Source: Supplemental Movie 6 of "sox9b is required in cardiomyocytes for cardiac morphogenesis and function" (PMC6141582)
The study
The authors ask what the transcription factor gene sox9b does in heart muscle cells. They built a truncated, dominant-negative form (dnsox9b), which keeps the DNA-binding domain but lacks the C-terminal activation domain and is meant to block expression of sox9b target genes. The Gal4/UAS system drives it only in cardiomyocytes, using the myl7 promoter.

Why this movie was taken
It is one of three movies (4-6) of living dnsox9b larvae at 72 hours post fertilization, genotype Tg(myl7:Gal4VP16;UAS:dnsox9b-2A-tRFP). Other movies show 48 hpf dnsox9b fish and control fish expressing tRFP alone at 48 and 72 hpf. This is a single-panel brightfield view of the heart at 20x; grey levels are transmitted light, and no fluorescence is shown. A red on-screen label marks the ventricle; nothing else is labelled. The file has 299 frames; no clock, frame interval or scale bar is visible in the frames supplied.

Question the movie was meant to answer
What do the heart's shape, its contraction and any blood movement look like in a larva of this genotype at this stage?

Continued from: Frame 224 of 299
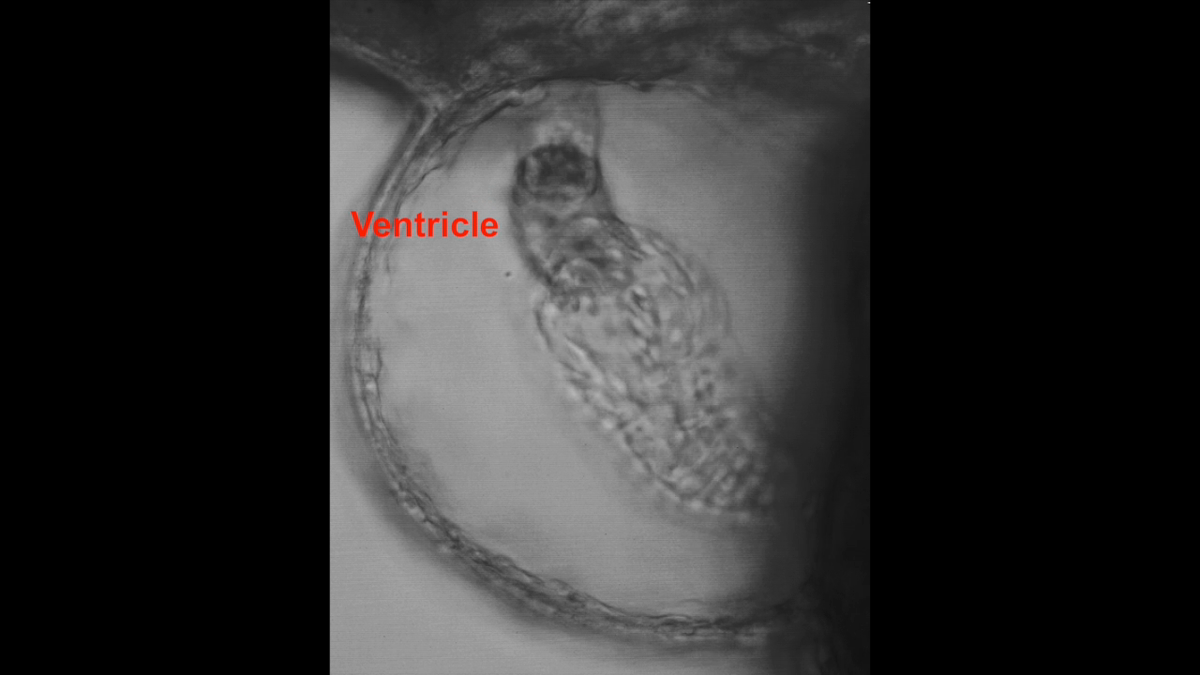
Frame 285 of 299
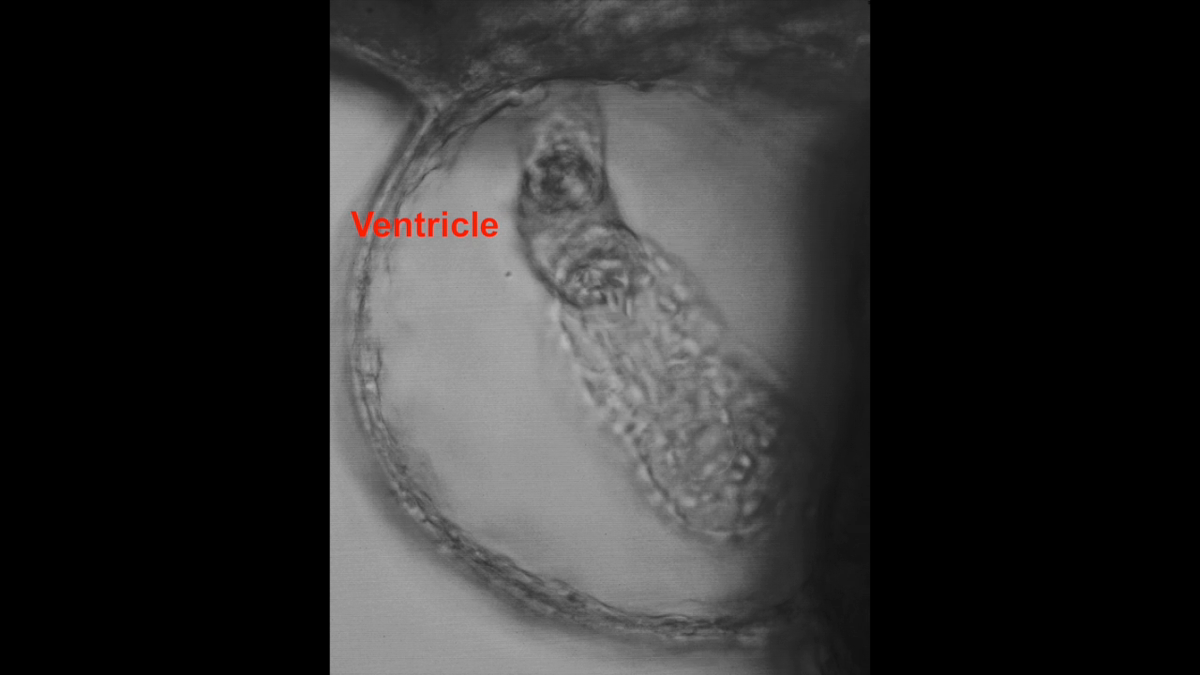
The heart beats about twice more, and the ventricle returns to nearly the same shape each time. Rhythm, chamber order, stretched form and pericardial edema all persist.

The latest beat suggests that the ventricle shortens unevenly: its outflow end draws back first, then its inlet end moves up as the wall crumples. This could reflect the order of contraction, or simply a looser attachment at the outflow; motion alone cannot map electrical activation. The ringed profile near the canal again appears only while the ventricle is short, as expected of a tissue fold or cushion.

When the ventricle releases, the crowd of blood cells below the canal streams through it, and the cells fill the ventricular inlet within about three frames, leaving the canal end of the atrium nearly clear. The exchange recurs every beat, but the arrangement of cells is new each time, as expected of circulating or freely mixing blood and not of wall turning inward. The outflow cap forms in this same step, probably from cells already pushed to the far end of the ventricle, and no cells can be followed beyond it. Blood visibly moves from atrium to ventricle with each beat, while ejection into the outflow remains unresolved.

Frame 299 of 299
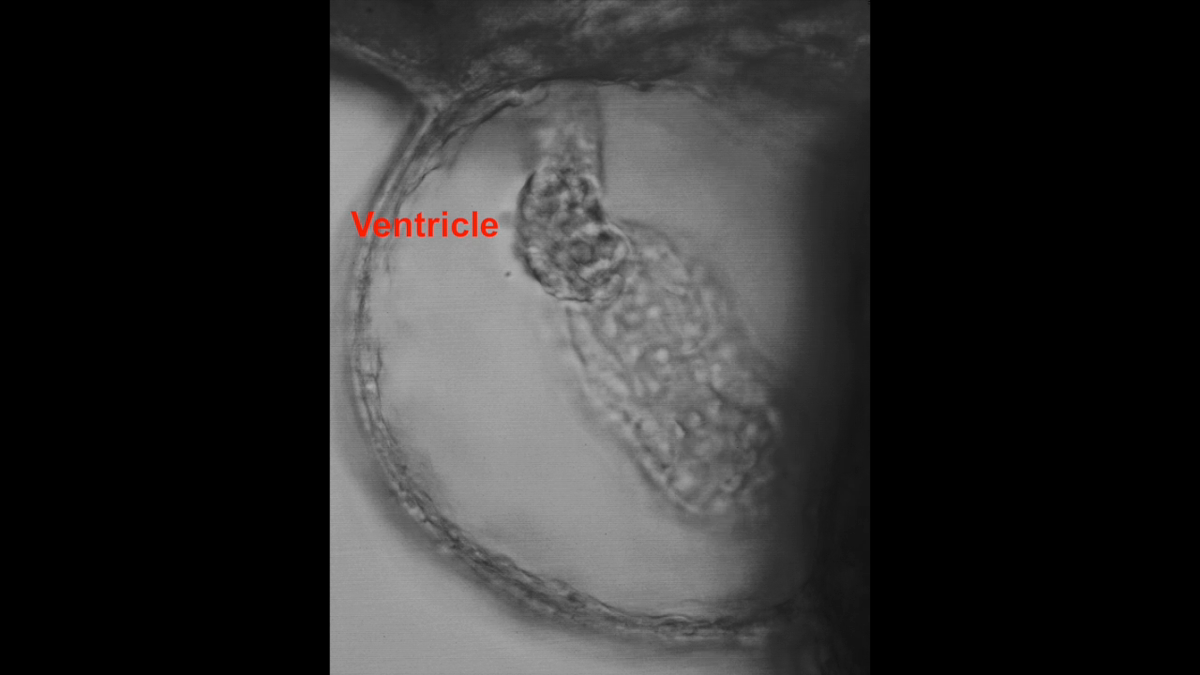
The heart ends the movie by starting another normal-order beat: the atrium lets go first, then the ventricle contracts. The atrial wall beside the canal, drawn straight at first, bulges by about frame 290, and blood cells reappear as rounded profiles in the refilling atrium. Most ventricular shortening follows, led by the outflow end drawing back, with the inlet end rising slightly later. This repeats the uneven shortening of the previous beat. The ringed profile near the canal returns as the ventricle becomes short.

The dark outflow cap breaks up inside the shortening ventricle and is gone by the end, so the blood cells there have left or dispersed. No sustained stream is seen running back into the atrium during the contraction, which makes exit through the outflow likely, but no single cell can be followed into the stretched outflow segment.

Overall, this larva has a rhythmic heartbeat in a small, stretched heart with severe edema. Its atrium visibly pushes blood cells into the ventricle at each beat; the forward output of the ventricle is not resolved. Weak output is likely, but this movie cannot separate a direct effect of dnsox9b on muscle from the consequences of abnormal shape and edema.

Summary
The heart is a muscular tube in which the atrium should contract first and push blood through the atrioventricular canal into the ventricle, which then ejects it through the outflow tract. This larva keeps that order. It beats about every 28 frames (range 26-31), completing ten to eleven beats; the rate in real time is unknown. The ventricle shortens over frames 1-15, begins relaxing around frame 20 as the atrial squeeze starts at the venous end, and is long again by frame 29 as the squeeze reaches the canal. It is long at frame 90, shows a two-step release before frame 224, and is short at frame 299 as another contraction develops. The atrium contracts as a travelling wave, clearest in the beat before frame 172. With each wave, blood cells gathered below the canal rush into the ventricle (frames 20-26, 220-224, 278-281), and a dark cap, probably of packed cells, forms at its outflow end, then clears as it contracts. Throughout, the ventricle stays narrow and the pericardium swollen, so the defect neither worsens nor recovers.

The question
The movie answers most of it. Shape is clear in every frame: a stretched heart with a small ventricle inside severe pericardial edema (frames 1, 90, 299). Incomplete looping is possible but cannot be judged from the side, since the control's chambers also appear in sequence. Contraction is clear: rhythmic and atrium-first, with the ventricle losing roughly a sixth of both its length and its width (frames 1-29). Blood movement is partly clear. The atrial wall and contracted ventricle repeat almost exactly from beat to beat, whereas the profiles inside the atrium and the filling ventricle do not, so these are free blood cells, and they move from atrium to ventricle every beat. Ejection is probable, because the ventricle's changing contents are gone when it is short and no sustained return stream is seen, but no cell can be followed into the outflow. With one larva, the movie cannot attribute these features to dnsox9b or separate weak muscle from effects of shape and edema.

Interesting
First, the atrial squeeze takes over a third of the beat to travel from venous end to canal (frames 160-172). This could mean slow conduction or retention of an immature, peristaltic pattern. I am fairly sure of the wave, unsure of its cause. Optical mapping of calcium or voltage, against tRFP controls, would test it.

Second, the packet of blood cells that enters the ventricular inlet leaves it before the ventricle contracts, with dark strands reaching back into the atrium (frames 28-31, 115-118, 144-147). Some blood may leak back through the canal. Reverse flow there is usual before valves form (PMC2773122), so this could be valve delay or simply a wide canal. I am unsure of the direction. Faster imaging of labelled red cells would measure forward and backward fractions.

Third, a ringed profile returns unchanged near the canal whenever the ventricle is short (frames 15, 187, 299). Its constancy makes it fixed tissue: a wall fold or a cushion. If cushion, cardiomyocyte dnsox9b might affect valve formation indirectly. Confidence in its identity is low. An endocardial reporter would identify it.

